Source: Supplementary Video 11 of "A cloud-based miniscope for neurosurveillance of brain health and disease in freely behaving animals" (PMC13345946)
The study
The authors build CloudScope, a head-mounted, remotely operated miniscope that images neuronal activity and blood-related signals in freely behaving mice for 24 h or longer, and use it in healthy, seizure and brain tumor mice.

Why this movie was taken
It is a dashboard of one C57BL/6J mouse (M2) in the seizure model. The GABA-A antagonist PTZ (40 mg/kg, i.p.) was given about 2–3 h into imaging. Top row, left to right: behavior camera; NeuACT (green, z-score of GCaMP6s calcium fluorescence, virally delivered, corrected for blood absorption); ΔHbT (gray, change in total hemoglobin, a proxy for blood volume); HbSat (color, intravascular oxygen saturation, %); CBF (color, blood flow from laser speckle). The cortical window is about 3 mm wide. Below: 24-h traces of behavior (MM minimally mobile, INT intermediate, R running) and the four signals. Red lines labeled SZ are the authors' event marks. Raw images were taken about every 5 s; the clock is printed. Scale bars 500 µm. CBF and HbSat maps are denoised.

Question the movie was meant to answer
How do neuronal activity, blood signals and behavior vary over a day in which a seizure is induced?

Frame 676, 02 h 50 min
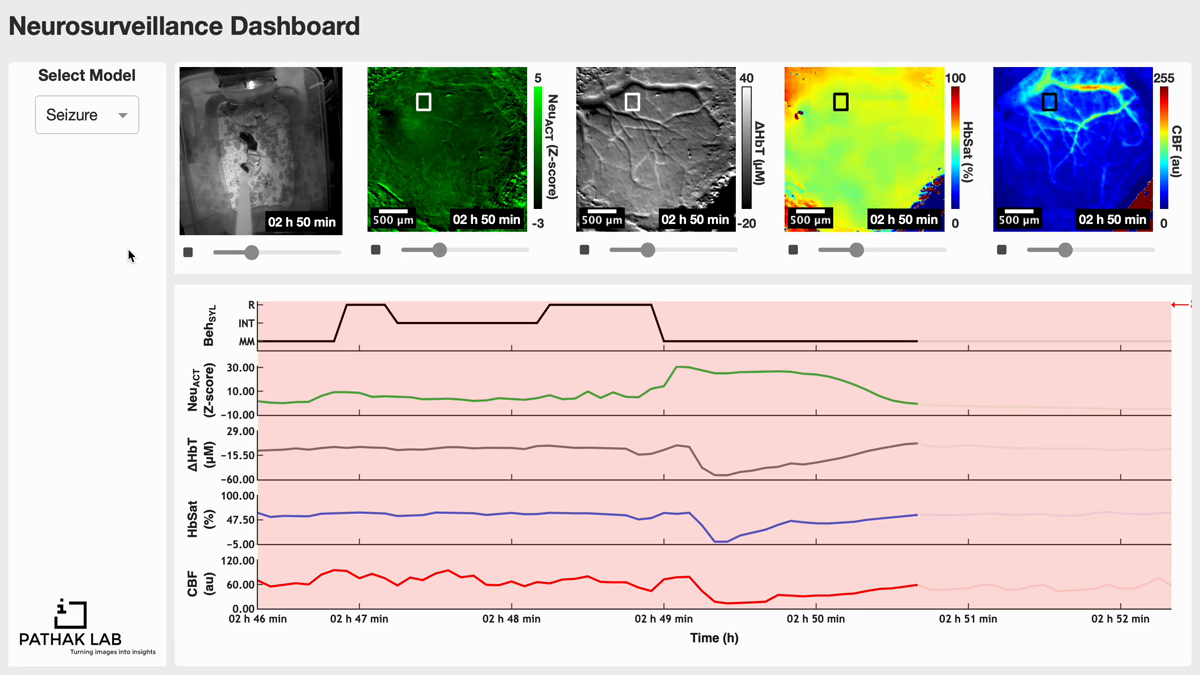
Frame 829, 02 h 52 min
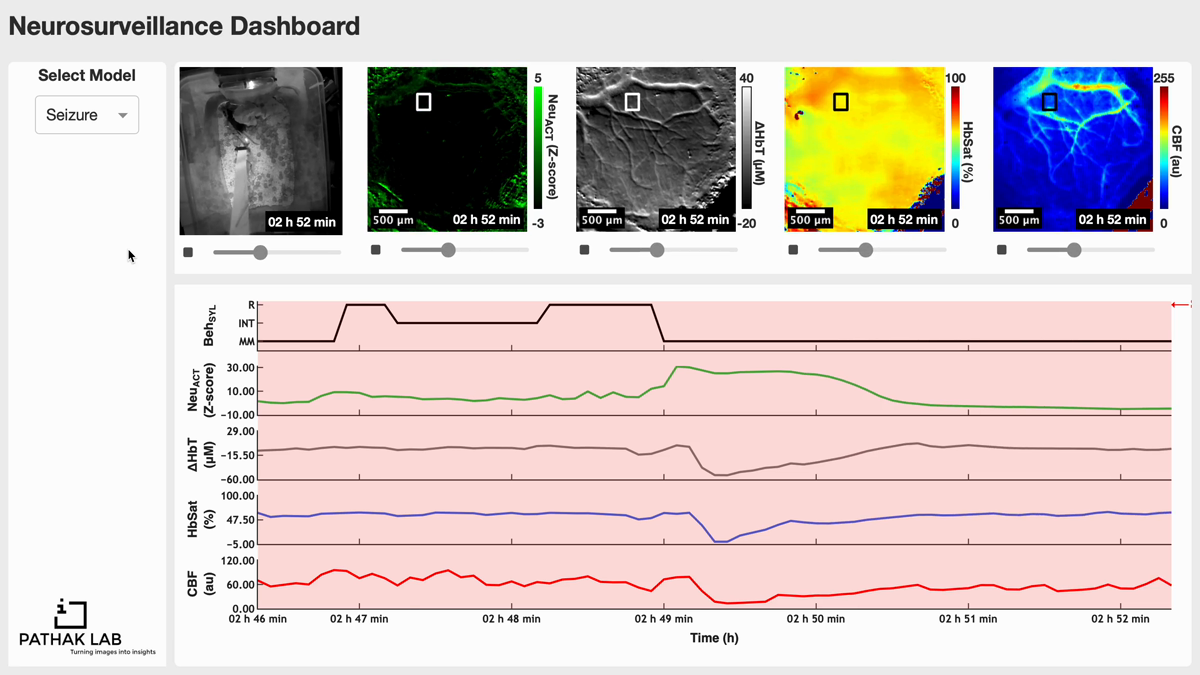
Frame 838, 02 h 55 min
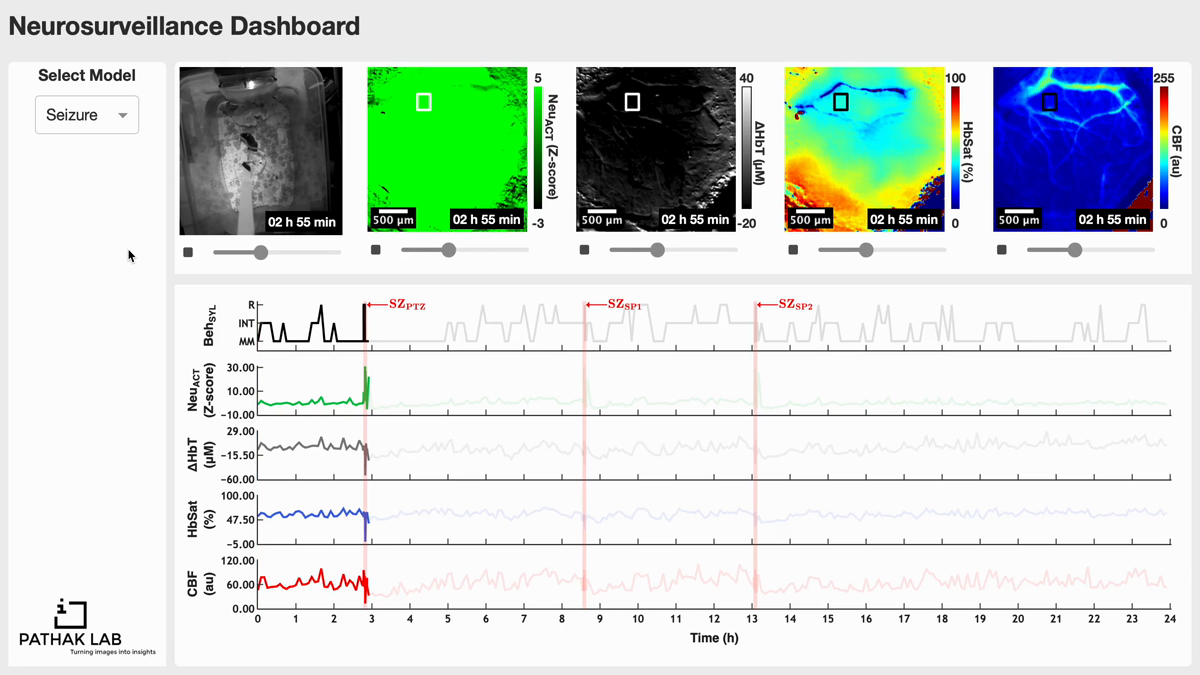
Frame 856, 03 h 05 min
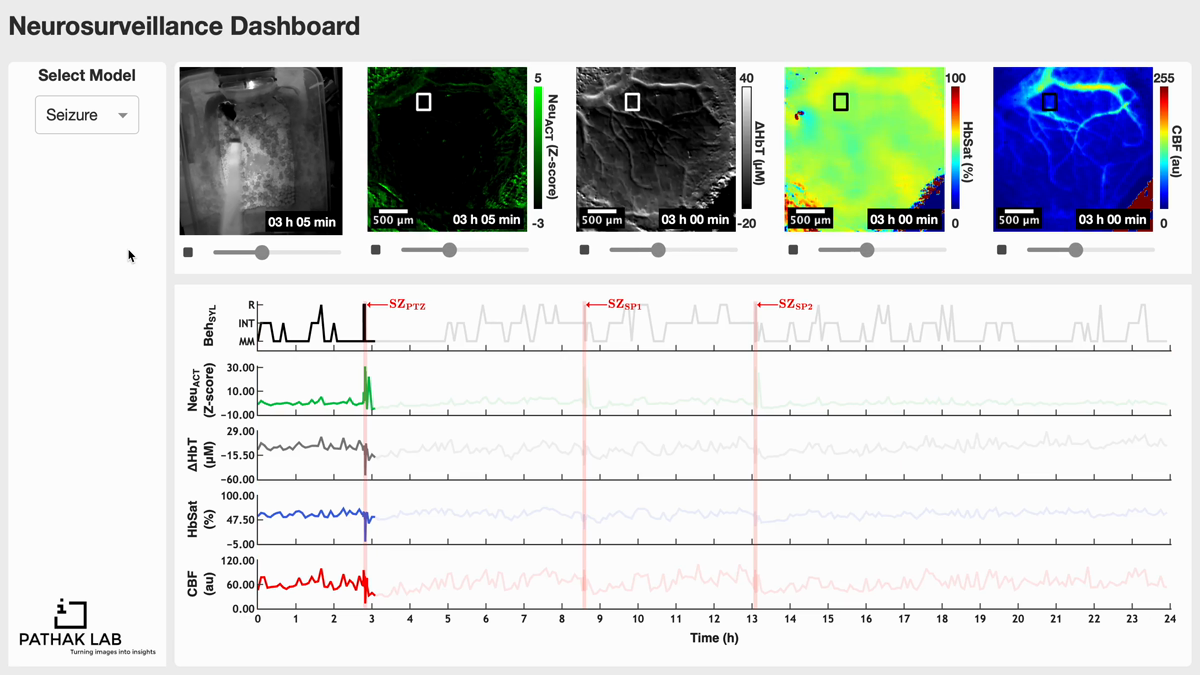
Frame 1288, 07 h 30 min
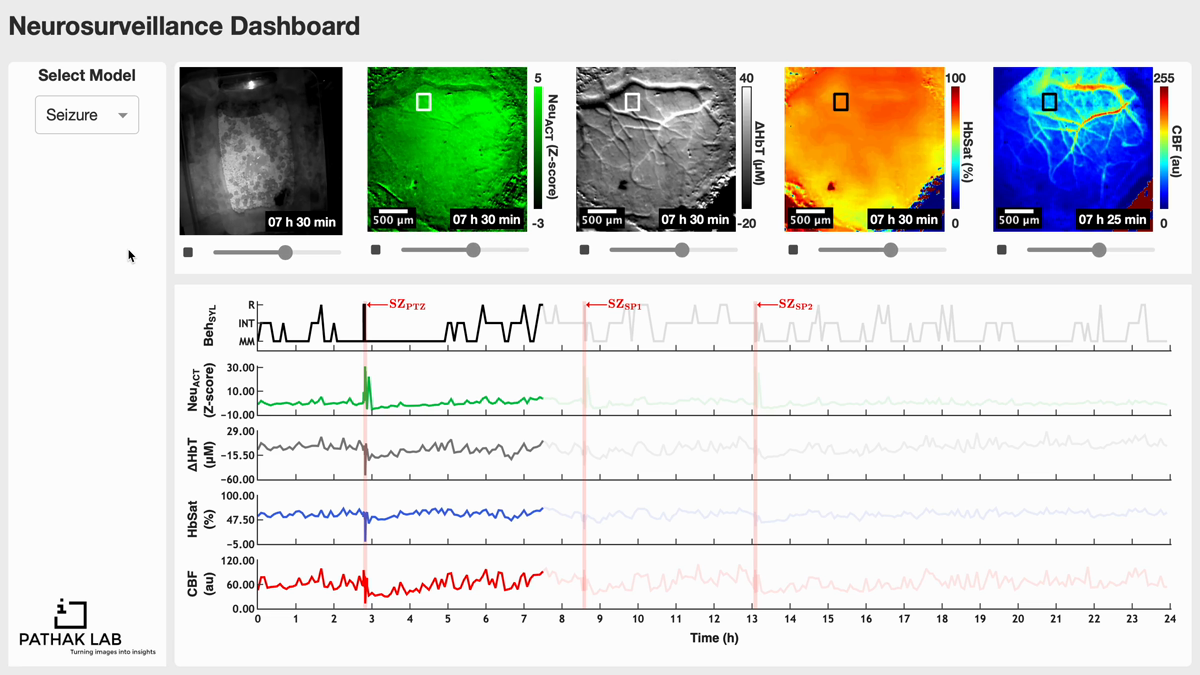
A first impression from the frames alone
All three discharges carry a front of lost blood volume and saturation with the same direction and similar speed. Seen: soon after each NeuACT climb (PTZ, SP1, SP2), ΔHbT and HbSat collapse first opposite the box. A sharp edge then reaches the box's side within about 10-15 s, at my estimate of 9-11 mm/min. The panel stamped 13 h 10 min, a repeat of about 13 h 05 min, catches it halfway: one side empty, the other filled, with high calcium on both. Apnea or a pressure fall would not draw a moving tissue boundary. Inference: a seizure-associated spreading depolarization with constriction behind it, entering each time from a fixed site beyond one margin. The shared path across one drug-evoked and two later events is the unusual part. The speed is at or slightly above the usual spreading depolarization range, so a fast conducted vascular constriction is a rival.

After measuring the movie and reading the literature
Blood-loss wave crosses cortex in seven seizures
In all seven seizures shown from four mice, an edge of blood loss swept across the imaged patch of cortex from the right of the image at about 7-12 mm per minute, which looks like a spreading depolarization (a slow wave of cells losing their charge), although no electrical recording was made to prove it.

The mechanism first: no DC or potassium record exists here, so spreading depolarization (SD) is inferred, not shown.

What is shown is a travelling loss of blood. In mouse 2's PTZ seizure and both later ones, blood volume rises, collapses at image right while the left is still full, and the edge crosses in 10-15 s. The panel stamped 13 h 10 min merely repeats the 13 h 05 min image.

The authors' wider-range clips let me time it. In 7 of 7 seizures from 4 mice the front runs right to left at 7-12 mm/min; the plane fit explains at least 90% of the variance in six and 72% in mouse 4. Repeat events keep their direction: three within 3 degrees in mouse 2, two within 3 degrees in mouse 1. Speckle flow, an independent contrast, follows the same order in 6 of 7. Saturation does so in 5 of 7, failing in mouse 2's two later seizures, which narrows the original claim. Baseline falls warn that fits alone are not proof: none of 20 reached 0.9, but two reached 0.73, one of them in the front's direction.

It is not the seizure arriving, because calcium lights up nearly at once, about 11-20 s before the volume falls. A pressure fall would not drain one part of the window while another is engorged. The neural evidence for SD is helpful but uneven. In 3 of 7 events calcium fades ahead of the edge and climbs again with it, in a similar direction; in the other four this is weak, inconsistent or absent, and in mouse 4 the volume falls before the second rise. Calcium shuts off right first in 6 of 7. I put SD with constriction at 80% and a purely vascular wave at 11%. Speed overlaps but exceeds the quoted 3-9 mm/min.

The paper plots the front in Fig. 4 and Extended Data Figs 7 and 8 but describes only vasoconstriction and hypoperfusion; I found no mention of spread, direction, speed or SD. SD after PTZ seizures is already known from electrodes in rats and as a slow calcium wave in awake mice. What remains new is the mapped blood front in freely moving mice and its repeated local path, including seizures hours after the drug.

The shared side across mice holds only in image coordinates: I found no orientation and no proof the cameras were mounted alike. A surgical margin could seed it. The healthy session showed no front, but its images are five minutes apart.

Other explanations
1. Conducted vascular constriction or blood steal without SD, about 11%. For: high-end speed; M4's volume fall precedes its second calcium rise; no second rise in M1 PTZ or clear one in M3. Against: near-straight contours (judged by eye), second calcium rise in 3 of 7, calcium shut-off right first in 6 of 7; conducted vasomotor responses are of order mm/s (general knowledge, not tested).
2. Seizure recruitment wave, about 4%. Against: calcium onset near-synchronous and earlier in 7 of 7. A fast recruitment wave would be unresolved at 5 s, but it would not explain the slow edge.
3. Apnea or pressure fall as cause of the edge, about 2%. Against: one part of the window is drained while another is still raised. It may deepen the later global trough; no respiration or pressure record.
4. Artefact of motion, focus, light or display, about 3%. Against: vessels look sharp and in place (by eye, not registered) and laser-speckle flow gives the same order in 6 of 7. HbSat shares inputs with ΔHbT and is not independent. The 13 h 10 min panel is a repeated image.
5. Several SD generators, as proposed for generalized seizures: compatible with SD; not testable beyond this window.

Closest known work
Nearest: PMC13607438 (opened, passages): rats, PTZ, DC electrodes; generalized tonic-clonic seizures trigger SD in cortex and hippocampus within 20-40 s of onset, occipital before frontal after brief seizures, argued multifocal. Same: PTZ generalized seizure followed by SD, similar timing. Differs: proves SD electrically at points; no blood maps or local front vector.
PMC10809036 (opened, passages): awake mouse PTZ, two-photon calcium; a slow terminal spreading wave often follows; 68 µm/s (4.1 mm/min) vector in one recording. Same: species, drug, calcium, vector fit. Differs: small field, no haemodynamics.
PMC8044138 (opened, passages): focal-seizure mice, optical blood-volume imaging of SD origin and spread; cites SD after generalized PTZ seizures.
PMC7566700 (opened, keyword only): sustained postictal arteriole constriction in awake mice; only keyword hit for propagation was in its references.
Not opened, abstracts only: PMC10445687 (seizure-SD complexes in Scn1a mice), PMC5154758 (postictal hypoperfusion), PMC8343016 (ictal neurovascular mapping). PMC13607438 cites SD after electroconvulsive therapy; that paper was searched for and not found.
Left as new: blood-volume and flow maps of the front in freely moving mice, in 7 of 7 seizures, with the same image direction on repeat events in 2 of 2 mice, including later seizures not freshly evoked by the drug.

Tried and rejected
13 h 10 min as a separate sighting: rejected, repeated image. Recruitment-wave reading: rejected by near-synchronous onset. HbSat as a tracer in M2's later events: failed, 2 of 2. CBF in M4: failed. Second calcium rise in all events: not supported, clear in only 3 of 7, and its order disagrees with ΔHbT in M4. Plane-fit R2 as a specific detector: weakened by two baseline falls at R2 0.73. Left-right contrast detector: also flagged non-seizure frames, which on inspection are smooth gradients; edge steepness alone did not separate them because SV7 uses a narrower display range and vessels add edges. Naming the anatomical side: no orientation found. A duplicate SV9 image was removed before fitting.

